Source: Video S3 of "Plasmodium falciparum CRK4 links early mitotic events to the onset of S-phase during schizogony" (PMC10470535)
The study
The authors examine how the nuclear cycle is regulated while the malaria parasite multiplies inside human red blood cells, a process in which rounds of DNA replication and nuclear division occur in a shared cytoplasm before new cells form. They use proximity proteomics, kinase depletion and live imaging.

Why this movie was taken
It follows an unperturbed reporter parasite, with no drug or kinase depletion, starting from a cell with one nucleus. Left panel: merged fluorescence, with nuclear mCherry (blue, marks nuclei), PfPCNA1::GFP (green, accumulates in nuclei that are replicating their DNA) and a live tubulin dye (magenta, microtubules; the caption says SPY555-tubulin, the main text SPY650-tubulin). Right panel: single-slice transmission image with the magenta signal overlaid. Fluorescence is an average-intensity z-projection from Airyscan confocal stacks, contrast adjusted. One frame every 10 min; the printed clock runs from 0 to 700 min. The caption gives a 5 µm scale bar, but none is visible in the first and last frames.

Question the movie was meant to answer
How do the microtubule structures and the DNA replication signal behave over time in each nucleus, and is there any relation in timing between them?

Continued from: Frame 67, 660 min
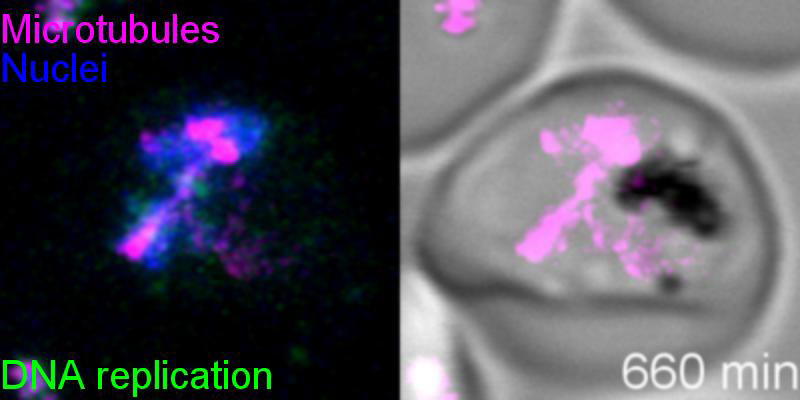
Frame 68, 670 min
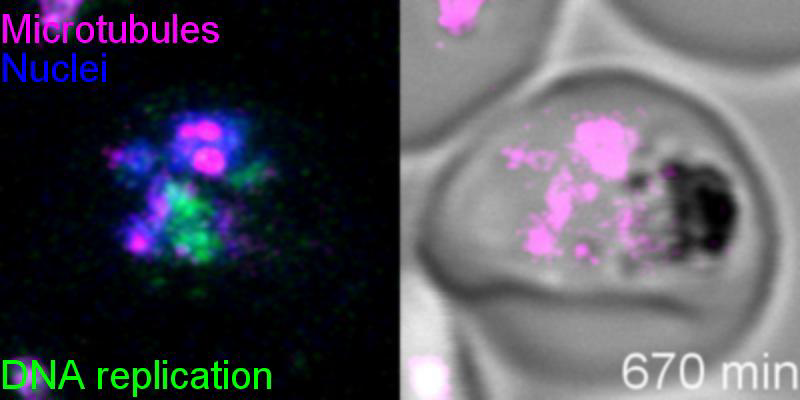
The haemozoin-side lineage, unresolved until now, has probably divided and started its fourth S phase. PfPCNA1 concentrates in two adjoining lobes between the anaphase nucleus and the haemozoin, where only diffuse microtubules and faint clamp signal lay at 660 min. A small microtubule focus sits beside each lobe, fitting two sister nuclei whose extended arrays have collapsed as replication begins. Their mCherry is weak and the haemozoin has shifted, so lineage is inferred from position. A fainter clamp patch nearer the haemozoin may be another nucleus.

The outer daughter's anaphase product exchanges its long bar for a compact focus at one end and a separate patch of microtubules, each with mCherry, so its chromosomes have probably separated. Neither has clear PfPCNA1.

In the neighbour's products, one dense focus has resolved into two adjoining foci, probably early pole separation about 30 min after S phase; the other stays single. Replication and mitosis thus proceed side by side in shared cytoplasm.

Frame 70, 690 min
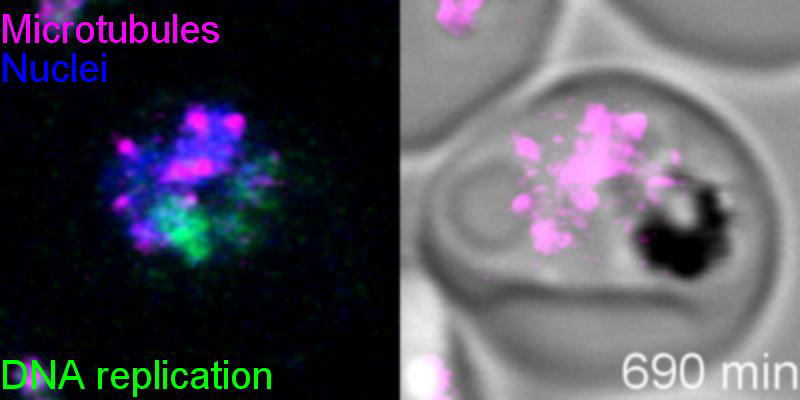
Both of the neighbour's products are now extending their spindles with PfPCNA1 still low, probably in early anaphase. The nucleus with paired foci at 670 min draws them further apart by 690 min. The other's single focus becomes a pair by 680 min and a bar by 690 min, so it follows about 10 min behind. Extension again comes after replication, here by roughly 30 to 50 min.

In the haemozoin-side lineage, the clamp stays concentrated in the adjoining lobes, so S phase continues. Weaker PfPCNA1 patches persist and broaden nearer the haemozoin, one beside a small microtubule focus. This supports additional replicating nuclei there, perhaps the other half of the lineage, though their boundaries are unresolved.

In the outer daughter's descendants, patchy microtubules give way to two small compact foci beside mCherry, while a third array stays patchy. The foci may be hemispindles collapsing before a fifth S phase, but none of these nuclei clearly accumulates PfPCNA1 yet.

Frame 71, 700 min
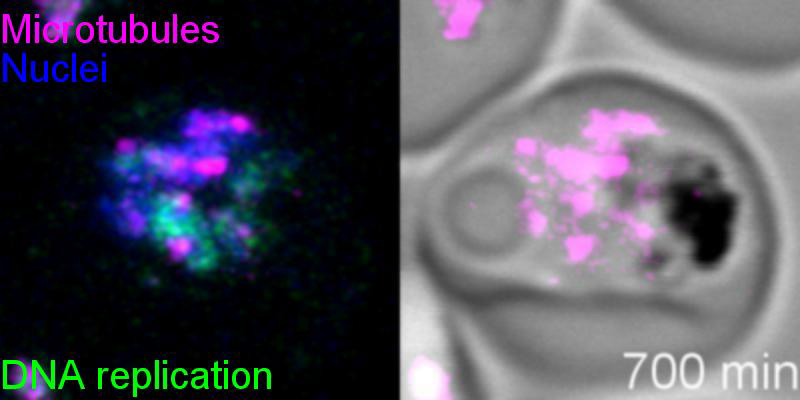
The neighbour's products carry their spindle extension further, while one of the outer daughter's descendants probably begins a fifth S phase. In one neighbour product, the paired foci are now joined by a patchy array along its mCherry mass. In the other, the bar has lengthened, with a dense focus at one end, probably a pole. Both keep PfPCNA1 low, as expected in anaphase. Beside the outermost compact focus, weak PfPCNA1 now overlaps mCherry that lacked it at 690 min, so the collapse suggested earlier may be leading into replication, though one faint frame cannot confirm this.

On the haemozoin side, the clamp persists but is dimmer in the two lobes, each now with a compact focus. The weaker clamp patches persist nearer the pigment, one with its own focus, supporting more than two replicating nuclei.

The movie ends before daughter cells form. Across resolvable cycles, replication accompanies compact microtubules and extension follows it, each nucleus on its own schedule; causation remains untested.

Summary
The parasite multiplies by schizogony: each nucleus replicates its DNA, then divides inside its closed envelope, and repeats within one shared cytoplasm. From 0 to 70 min a single nucleus holds an extended microtubule array, probably a hemispindle, and diffuse PfPCNA1. By 80 min the microtubules have collapsed to a focus and the clamp has entered the nucleus as the cytoplasm loses it. Replication ends by about 170 min, the spindle extends from 220 min, and the chromosomes separate by 270 min. The two sisters replicate together from about 290 to 360 min, each with a compact spindle, and enter division near 390 to 400 min. From 440 min the probable four nuclei diverge: at 500 min one replicates, two have finished and one has yet to start. Fourth S phases begin at about 550, 580 and 670 min in different lineages. At 700 min replicating nuclei lie beside probable anaphase nuclei, and no daughter cells have formed.

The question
Partly answered. In the first two rounds the relation is clear: extended microtubules collapse as PfPCNA1 enters the nucleus, within one 10 min interval (70 to 80, 280 to 290 min). The focus stays compact and usually enlarges during S phase, and extension follows clamp loss by roughly 20 to 50 min (170 to 220, 370 to 390 or 400 min). Later nuclei broadly repeat this order on separate schedules (440, 490, 580 min). Neither change leads consistently: compaction may appear one frame before the clamp (430 to 440, 510 to 520 min), yet at 550 min one nucleus loads the clamp while its microtubules are still patchy. A compact focus alone does not mean replication. Overlapping projections blur haemozoin-side nuclei, especially after 600 min. One unperturbed cell sampled every 10 min shows association, not causation.

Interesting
1. PfPCNA1 breaks into patches before fading, near the nuclear edge at 140 and 630 min. Peripheral heterochromatin may replicate last. The patches are fairly certain, their identity a guess. Test: nucleotide-analogue pulses in suitably engineered parasites, with HP1 labelling.

2. S phase shortens from about 80 to 100 min to 60 to 90, then about 40 to 60, while peak PfPCNA1 signal in the whole cell rises about 1.7-fold from the first to the third round. A growing supply of replication proteins could speed later rounds, although origin use may also change. Moderate confidence for the shortening, low for its cause. Test: track many nuclei in 3D at 2 to 3 min intervals, vary the supply of replication proteins and map origins by round.

3. Haemozoin-side nuclei start their third S phase 40 to 80 min after the outer daughter, although the first sisters were synchronous. Between 440 and 460 min they lose about two thirds of their PfPCNA1 while the other pair loads it, and one starts as that pair finishes. This fits nuclei queuing for a limited replication resource, as proposed from lineage tracking elsewhere (PMC13408688); inherited pole differences or local cytoplasm could also contribute. The lag and the clamp loss are likely, the cause is open. Test: raise replication protein levels and see whether the lag shrinks, and label centriolar plaques by age.

